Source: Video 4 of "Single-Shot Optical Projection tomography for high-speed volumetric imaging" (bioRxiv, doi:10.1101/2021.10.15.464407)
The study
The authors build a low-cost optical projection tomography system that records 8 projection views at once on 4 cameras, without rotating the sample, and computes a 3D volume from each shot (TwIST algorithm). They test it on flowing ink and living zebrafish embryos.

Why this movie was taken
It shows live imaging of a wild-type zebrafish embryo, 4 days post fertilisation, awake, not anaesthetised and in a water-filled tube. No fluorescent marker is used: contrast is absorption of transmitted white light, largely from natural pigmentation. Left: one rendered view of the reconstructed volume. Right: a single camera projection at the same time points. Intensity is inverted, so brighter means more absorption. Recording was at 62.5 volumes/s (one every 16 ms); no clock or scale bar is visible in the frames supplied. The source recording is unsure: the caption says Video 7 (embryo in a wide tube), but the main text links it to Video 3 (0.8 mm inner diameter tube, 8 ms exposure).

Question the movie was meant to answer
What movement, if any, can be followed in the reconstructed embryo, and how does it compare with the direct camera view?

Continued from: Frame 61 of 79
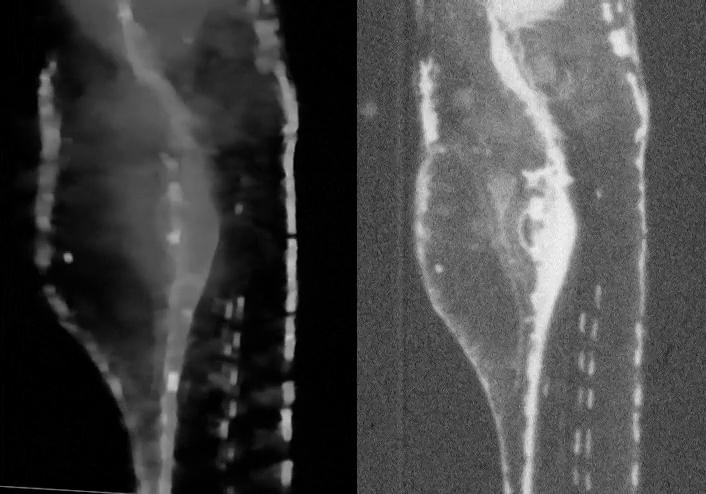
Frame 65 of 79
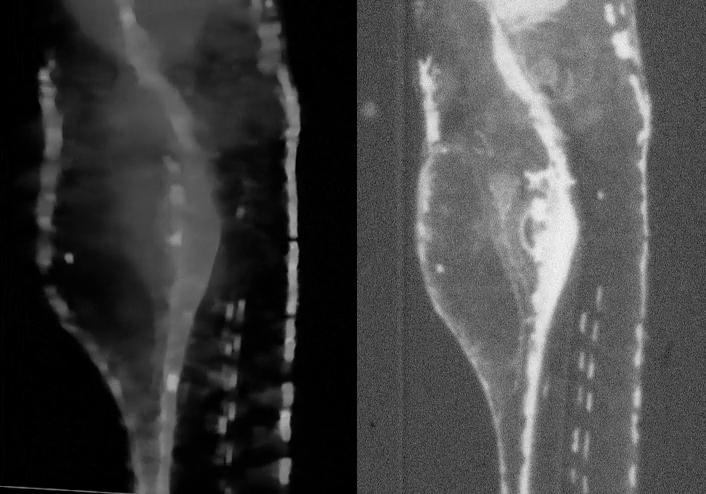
The heart contracts for the third time. From frame 62 the rounded atrial patch empties, and the area beside the front belly pigment, the ventricle, darkens through frame 65. This onset comes 24 frames after the second, which came 24 after the first, so the beat is regular at about 0.38 s, near 157 per minute. The reconstruction shows the ventricle darkening on the same frames. The body tilts during this interval, but the same opposite changes occurred in earlier beats when it tilted less.

The fin and tail beat continues: the tail end is toward the belly at frames 62 and 65 and swings back at frame 64, when the fin spreads. Added to this, the shoulder of the dorsal stripe and the flank spot move toward the back, giving the trunk a slow tilt. The final posture therefore combines one phase of the fast stroke with this tilt. The gut lines show no constriction.

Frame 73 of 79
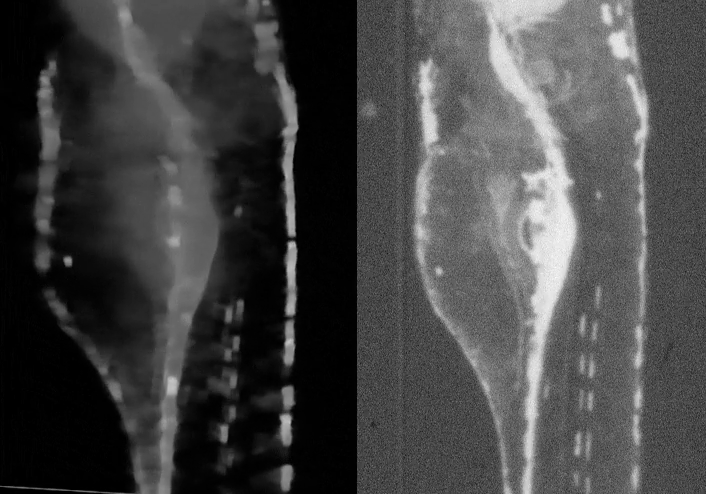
The ventricle empties to finish the third beat. In the camera view it stays grey beside the front belly pigment until about frame 67, then pales, while the outflow spot headward of it darkens from frame 69. The emptied atrium remains as a pale pocket until it starts to refill near frame 71. The same pocket followed each earlier atrial contraction, so its return is part of a regular cycle. The reconstruction again follows the ventricle.

The larva makes nearly three more strokes, with the pectoral fin spread at frames 67, 70 and 73 and the tail end toward the back each time. Meanwhile the slow tilt undoes itself: the shoulder of the dorsal stripe and the flank spot move toward the belly. Part of the apparent pivot between the first and last frames comes from the stroke phase, since the interval starts with the tail swung bellyward and ends with it swung back. The lengthwise jumps in the reconstruction also keep time with the strokes. Swim-bladder pigment and the gut-wall lines show no contraction.

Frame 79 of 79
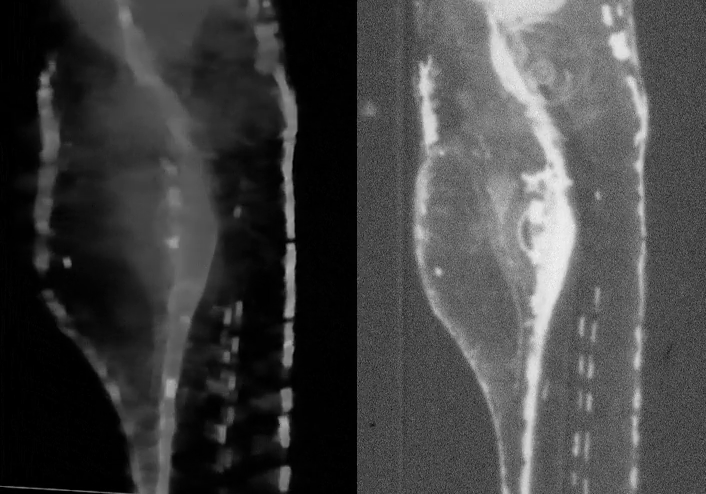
The larva is still beating when the movie ends. The pectoral fin spreads around frames 73 to 74 and 76 to 77, and the rear flank dashes and tailward dorsal stripe swing toward the back near the second spread and toward the belly at frame 78. The lean that appears between the first and last frames is mostly a difference in stroke phase. The body has made about 25 strokes in 1.25 s without advancing, so it is active but not travelling.

The heart is refilling after its third beat. The outflow spot fades, the ventricle beside the front belly pigment is pale, and the atrial patch replaces the pale pocket as it gradually darkens. The sharper ear and yolk edges at the end are an image effect, but the chamber changes follow the established sequence. The gut shows no constriction.

Overall, the reconstruction follows the body beat and the pulsing of the atrium and ventricle, but not the fine ear, gut and fin detail seen by the camera. Much of its extra lengthwise movement is probably side-to-side tail sway seen obliquely.

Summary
Melanophores in this 4-day zebrafish larva absorb light and act as landmarks on the body, while blood makes the heart chambers faintly grey. The 79 frames are consecutive volumes 16 ms apart, about 1.25 s in all, and two rhythms run through them.

The heart beats three times. A rounded patch in front of the yolk, probably the atrium, fills slowly and empties within about 64 ms from frames 14, 38 and 62. The area beside the front belly pigment, probably the ventricle, fills at those moments, and begins emptying into an outflow spot further headward about 0.11 s after each atrial onset. The period is 0.38 s, about 157 beats per minute.

The larva also beats its body at about 20 per second throughout. A band just headward of the yolk, probably a pectoral fin spread edge-on, appears once per cycle. The tail end swings with it, and the whole body rocks a few micrometres headward and tailward. A slower lean toward belly or back is added, most toward the belly near frame 48 and toward the back near frame 64. The larva does not advance. Melanophores keep their arrangement, as expected over so short a time, and the gut shows no constriction.

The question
The movie answers it: heartbeat and body movement can both be followed in the reconstruction. Its ventricular signal rises and falls with the camera's in all three beats (frames 14–26, 38–50, 62–72); its atrial signal is noisier because it also flickers with the body beat. Movement toward belly or back agrees closely between the views. Lengthwise movement has the same rhythm in both but is nearly twice as large in the reconstruction, with the excess growing and lagging toward the tail. The dorsal rendering of the same recording shows a side-to-side wave with the same pattern, so the excess is probably real sway seen obliquely, which this one camera cannot see, rather than jitter. The camera alone resolves the fin band, ear edges and gut-wall lines. Patches on the reconstructed central stripe brighten and fade with the strokes and mark no pigment change.

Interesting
1. The order atrium, ventricle, outflow can be read without any label, apparently from blood absorption. I am confident of the rhythm and the opposite chamber changes, and moderately confident of the chamber names. Imaging the same view in a line with labelled heart muscle and red cells, or in one with a reversibly stopped heart, would test this.

2. The larva beats continuously for at least 1.25 s without travelling. In open water, slow-swim bouts last about 0.15 s with fin beats near 28 per second, while fin beating also stirs water along the skin and continues without pause in mutants that sense hypoxia (PMC4097112). Sustained beating in a narrow tube may therefore be respiratory, or the larva may be swimming against a restraint; this is a guess. Varying oxygen and tube width, with tracer beads and paralysed controls, would separate these and exclude outside vibration. Faster recording would also exclude a true rate near 42 per second, which this sampling could disguise as 20; the delay of the wave from head to tail favours 20.

3. The flank pigment forms two rows of fairly evenly spaced dashes. These may be left and right lateral-stripe melanophores spaced in step with the muscle segments. My confidence is moderate for the two sides and low for the segmental spacing. Imaging melanophores alongside labelled segment boundaries in several larvae would test it.

